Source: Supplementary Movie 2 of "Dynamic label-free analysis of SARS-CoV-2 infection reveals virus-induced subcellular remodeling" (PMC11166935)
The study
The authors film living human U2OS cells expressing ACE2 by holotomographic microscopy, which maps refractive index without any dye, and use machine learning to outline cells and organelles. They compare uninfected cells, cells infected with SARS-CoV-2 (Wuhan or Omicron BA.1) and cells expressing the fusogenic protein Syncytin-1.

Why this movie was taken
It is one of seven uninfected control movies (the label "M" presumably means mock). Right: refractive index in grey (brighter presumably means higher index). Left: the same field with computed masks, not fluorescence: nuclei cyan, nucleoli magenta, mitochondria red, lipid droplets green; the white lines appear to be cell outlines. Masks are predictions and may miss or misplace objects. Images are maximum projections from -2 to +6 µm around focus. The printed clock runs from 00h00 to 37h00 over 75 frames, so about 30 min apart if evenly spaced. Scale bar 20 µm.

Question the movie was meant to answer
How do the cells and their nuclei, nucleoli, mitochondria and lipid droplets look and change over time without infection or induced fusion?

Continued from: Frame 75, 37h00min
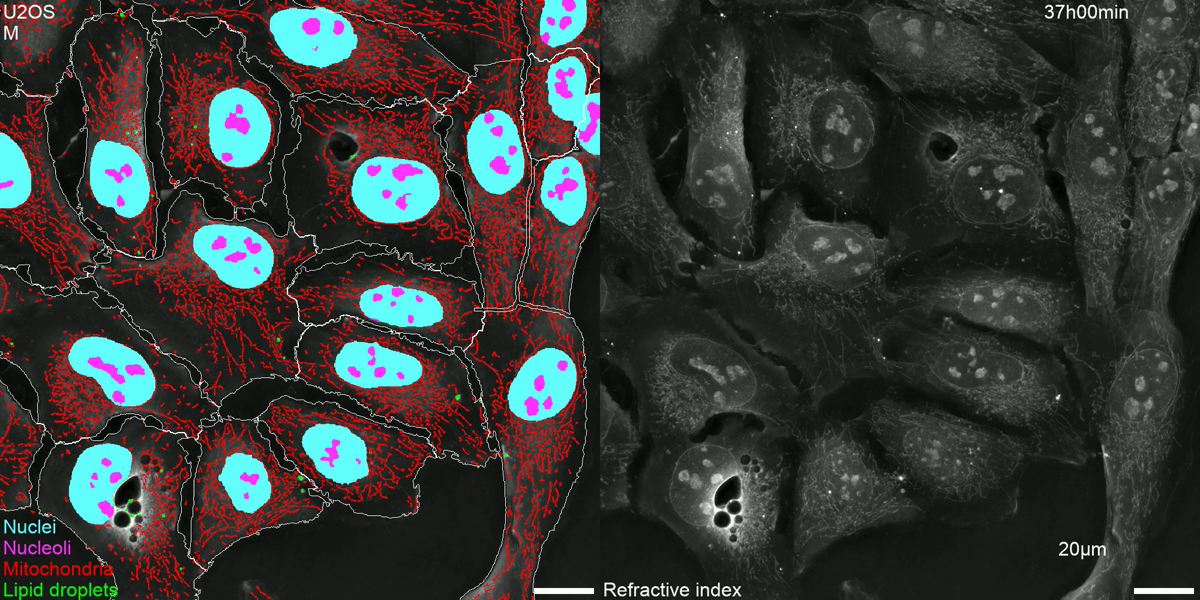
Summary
U2OS-ACE2 cells, given neither virus nor fusogen, crawl with actin-driven protrusions, pull on neighbours and divide. Over 37 hours, a sparse group became a near-continuous but repeatedly opening sheet through division, crawling and cells entering from the edges. I saw about eleven divisions: near 01h30, 05h00 and 18h00, six clustered from 22h00 to 23h30, then at 35h00 and 36h30. Cells rounded, lost visible nucleoli, cleaved and usually flattened within about an hour. Several small nucleoli then returned, consistent with resumed rRNA synthesis, and mitochondria spread outward, probably along microtubules. Bridges sometimes outlasted respreading: one persisted from 05h00 to at least 07h00. Five cells could be followed from birth to division, over about 17 to 21 hours.

Between divisions, cells often turned away after contact, which fits contact inhibition of locomotion. They also thickened and respread, probably through actomyosin contraction. Vacuoles swelled, split and shrank within hours, sometimes indenting nuclei. Borders and tethers changed without visible fusion, and lipid droplets stayed scarce.

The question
The movie answers this partly. It clearly shows that control cells remain motile and divide, mostly with one nucleus each (00h00, 28h30, 37h00). Nuclei are mainly oval, but lobed (00h00, 09h00) or vacuole-indented ones (37h00) occur without infection. Nucleoli disappear at mitosis and return as several small bodies, some later becoming larger and compact. Mitochondria form perinuclear networks and long threads that follow cell shape. Lipid droplets are few throughout: predicted droplet area stays near 1 µm² per nucleus, although some masked specks are probably midbodies or remnants. It is also low in two other control fields, while one Wuhan-infected field has several-fold more from its start and much more later. Masks fail in dense mitotic cells (22h30), so organelle counts there are unreliable. A few fields can't establish population variability or prove what causes a difference.

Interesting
First, vacuoles cycle in size and recur after division in one lineage, still indenting a nucleus at 37h00. They could be macropinosomes or swollen endolysosomes. I'm confident of the cycling, less so of inheritance or identity. Fluorescent dextran uptake, LAMP1 labelling and macropinocytosis or PIKfyve inhibitors would help distinguish these.

Second, division timing seems to follow ancestry. Two cells in the 22h00 to 23h30 burst are probably the sisters born at 01h30, dividing about 30 minutes apart after 20 to 21 hours. The two daughters born at 18h00 divided at 35h00 and 36h30. In a leukaemia line, sister cycles are strongly correlated and differ by about 2 hours on average [PMC6303304]. I'm confident of the second pair and fairly confident of the first; two cells in the burst can't be linked to any division, so chance or a common stimulus may also contribute. Lineage tracking with a FUCCI cell-cycle reporter across many fields would test this.

Third, a cell whose nucleus stayed lobed from 00h00 segregated chromosomes into two plates at 18h00. Both daughters soon had nuclei as smooth as their neighbours' and each divided again. Mitosis may reset nuclear shape by rebuilding the envelope. I'm confident that it divided and that the lobes were lost, less so of the mechanism. Lamin and histone reporters, with DNA content measured, would test envelope rebuilding and accurate segregation.

